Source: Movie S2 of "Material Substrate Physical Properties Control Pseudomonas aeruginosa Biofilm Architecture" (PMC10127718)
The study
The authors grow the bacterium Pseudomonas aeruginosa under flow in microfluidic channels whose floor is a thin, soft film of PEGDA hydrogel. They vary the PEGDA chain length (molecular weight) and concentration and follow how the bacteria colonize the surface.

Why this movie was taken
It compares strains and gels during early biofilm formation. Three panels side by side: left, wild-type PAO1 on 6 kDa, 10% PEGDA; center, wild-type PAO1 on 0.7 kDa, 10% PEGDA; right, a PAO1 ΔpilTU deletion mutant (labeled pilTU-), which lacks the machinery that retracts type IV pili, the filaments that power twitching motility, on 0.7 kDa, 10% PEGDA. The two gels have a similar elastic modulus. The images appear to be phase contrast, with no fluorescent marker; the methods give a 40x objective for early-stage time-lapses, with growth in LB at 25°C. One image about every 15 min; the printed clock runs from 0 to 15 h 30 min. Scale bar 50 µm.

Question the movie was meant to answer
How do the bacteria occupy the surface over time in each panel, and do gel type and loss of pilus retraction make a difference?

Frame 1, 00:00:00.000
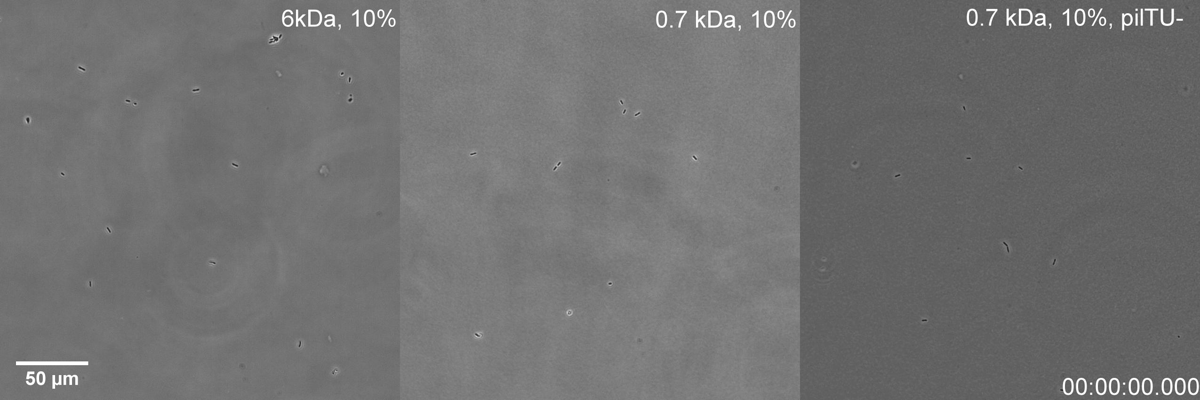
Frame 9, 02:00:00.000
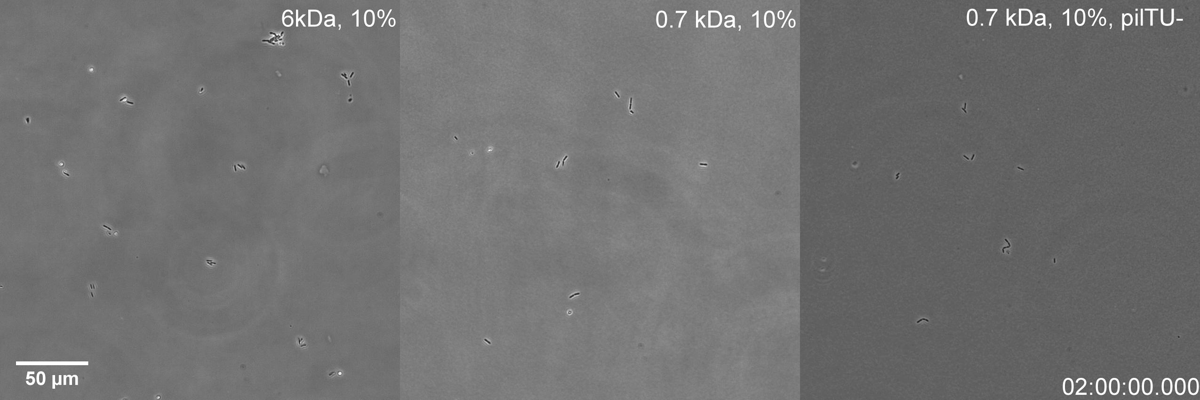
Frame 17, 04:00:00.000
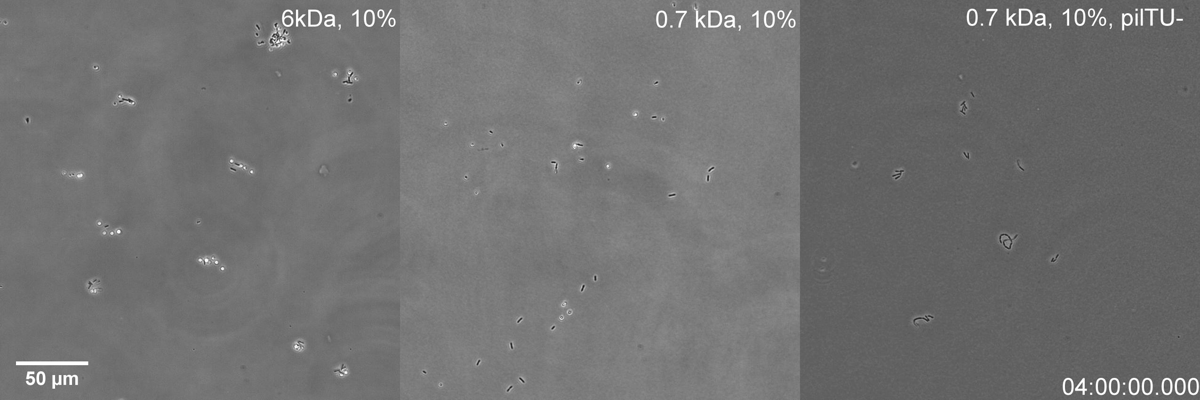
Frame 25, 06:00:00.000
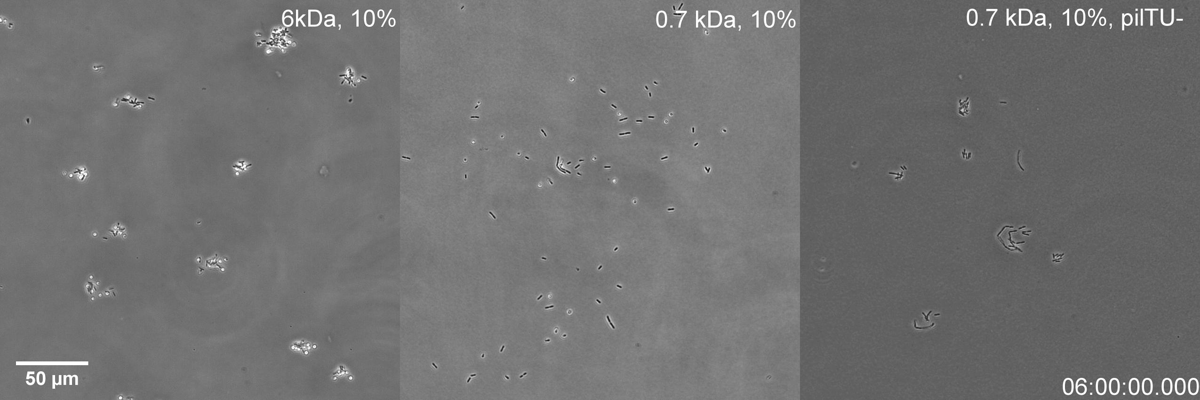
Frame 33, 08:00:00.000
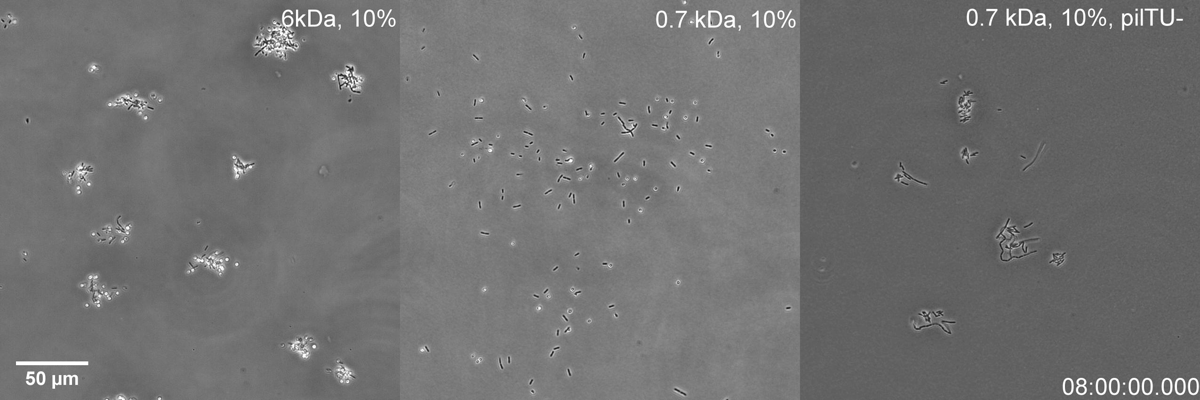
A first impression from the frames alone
Wild type on 6 kDa is restless but trapped: it matches the mutant in colony pattern, not in single-cell behaviour. Seen: wild-type cells on 6 kDa form isolated clusters, as the mutant does on 0.7 kDa. Their cells still change orientation, regroup, tighten and loosen from frame to frame, whereas early mutant cells stay flat and grow in place. Established: PilT/PilU retraction drives twitching. Inference: on 6 kDa the machinery probably still works, but its pulls do not become net transport. Pili may slip, the long-chain network may give way locally, or the cell body may stick too strongly at one point. Similar modulus makes bulk stiffness an unlikely cause, so the relevant property may be mesh-scale or adhesive. The movie therefore separates having retraction from being able to crawl.

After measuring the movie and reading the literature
Wild-type cells tip upright; retraction mutants lie flat
In one filmed field per condition, normal bacteria trapped in clusters on a long-chain gel tipped up on end within the first 2.5 hours at 10 of 11 starting sites, while pilus-retraction mutants on a short-chain gel, which build similar clusters, did so at none of 7, so look-alike colonies can hide different single-cell behaviour.

The decisive control is missing: the retraction mutant ΔpilTU was not filmed on 6 kDa in any movie available, and pili are not visible. What follows separates what is seen from what is inferred.

Wild-type P. aeruginosa on the 6 kDa gel and ΔpilTU on the 0.7 kDa gel both stay as isolated clusters, and the paper calls them alike, citing this movie. The first reader saw that their cells behave differently. That holds for tipping out of the plane. With founder sites chosen automatically, bright round, apparently end-on cells appear in the first ten frames at 10 of 11 wild-type sites on 6 kDa and 0 of 7 mutant sites. The contrast survives thresholds of 0.6 to 0.9 and fades at 0.45, where halos are counted. Spot counts in frames 1 to 17 rise from 2 to 29 on 6 kDa and stay zero in the mutant. Two of 11 sites show isolated cells clearly going up and back down.

Other measures cut against the original wording. Turning within the plane does not differ (9.5 against 6.8 degrees per frame, P=0.29). Mutant daughters pivot and chains snap. Wild type on 0.7 kDa also tips, at 5 of 7 sites, so tipping is not peculiar to the trapped cells.

That last result helps one point: on the same 0.7 kDa gel, wild type tips and the mutant does not, so the strain matters. It suggests, without proving, that tipping on 6 kDa also uses retraction. A published simulation supplies a mechanism: pulling at one pole raises the cell, and upright motion has little persistence. I put this at about 50%. One-pole holding with growth or flow, or a mutant pinned flat by surplus pili, remain open. Strong whole-body sticking fits poorly.

Repeats are poor. Movie S1 is the same field. Movie S3 is independent but has no mutant, and most of its 6 kDa cells are quiet over 20 to 60 minutes.

The mechanistic inference is mostly the paper's: stiffness is set aside and large mesh is proposed to reduce pilus attachment and productive retractions. Fig S1 shows pilus-less ΔpilA making domes on both gels tested, so colony shape cannot reveal pilus activity. The paper's speed, net displacement over time, does not score tipping, and I found no posture comparison. Upright pilus-driven posture is itself known. This is a new case of a known behaviour, from one field per condition.

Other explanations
1) On 6 kDa, tipping comes from one-pole holding plus flow, growth or division, not retraction (about 25%). For: tipping often follows division; brighter spots are commoner on 6 than 0.7 kDa; mutant never filmed there. Against: the same-gel strain difference on 0.7 kDa; 2 isolated sites reverse. Shear detachment equal on all gels (Fig S2B) does not test one-pole holding.
2) The mutant is held flat by surplus unretracted pili or poor separation, so its flatness says little about pulling (about 15%). For: long chains at 2 of 7 founders; a literature abstract ties pilT deletion to more surface pili. Not excluded.
3) Flagella tip the WT (about 5%). Against: some Movie S3 cells, probably ΔfliC, pivot.
4) Focus or display artefact (about 5%). Against: rods and bright spots coexist in one WT frame, and the mutant contrast holds at three thresholds. For: it fades at 0.45, and brightness of WT cells on the two gels is not comparable, since end-on cells on 0.7 kDa often look ringed.
5) First reader's 'body sticks too strongly at one point': strong whole-body sticking is disfavoured by tipping; holding at one pole survives as rival 1.

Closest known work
Nearest opened: PMC10127718 (source). Same clusters and same idea of unproductive retraction on large mesh. Left as new: early tipping in WT on 6 kDa (10 of 11 sites) against flat mutant founders (0 of 7).
PMC11125545 (opened, keyword passages): simulated retraction torque makes weakly held P. aeruginosa go upright; low-persistence walking vs crawling. No PEGDA gel or pilTU comparison in those passages. It cites Gibiansky 2010, whose title reports upright walking by type IV pili; I could not open that paper.
PMC10259483 (opened, keyword passages): softer gels reduce twitching and bring early 3D colonies; varies stiffness, neglects reorientation.
PMC5385500 (opened, keyword passages): twitching model against cells on glass; no mutant posture comparison there.
PMC5856753 (opened, keyword passages): polar adhesion rearranges daughters during growth; non-pilus route, no gel or pilTU contrast there.
PMC6581867 (abstract only): Caulobacter Tad pilus retraction turns cells upright; other species and pilus.
PMC4263163 (abstract only): slingshot motion on soft brushes.

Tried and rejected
Misplaced first crops and a count contaminated by labels were discarded. Hand-picked founders (9 WT, 7 mutant) were replaced by automatic sites. In-plane angles did not separate WT 6 kDa from mutant (P=0.29). Movie S3 angles (over 30 deg in 20 min: 18% on 6 kDa, 15% on 0.7 kDa 20%) are no clear difference, and are contaminated by drawn tracks and loss of moving cells. Movie S1 rejected as a repeat. My earlier view that WT on 0.7 kDa lies mostly flat and that the gel itself drives tipping was narrowed after a check.

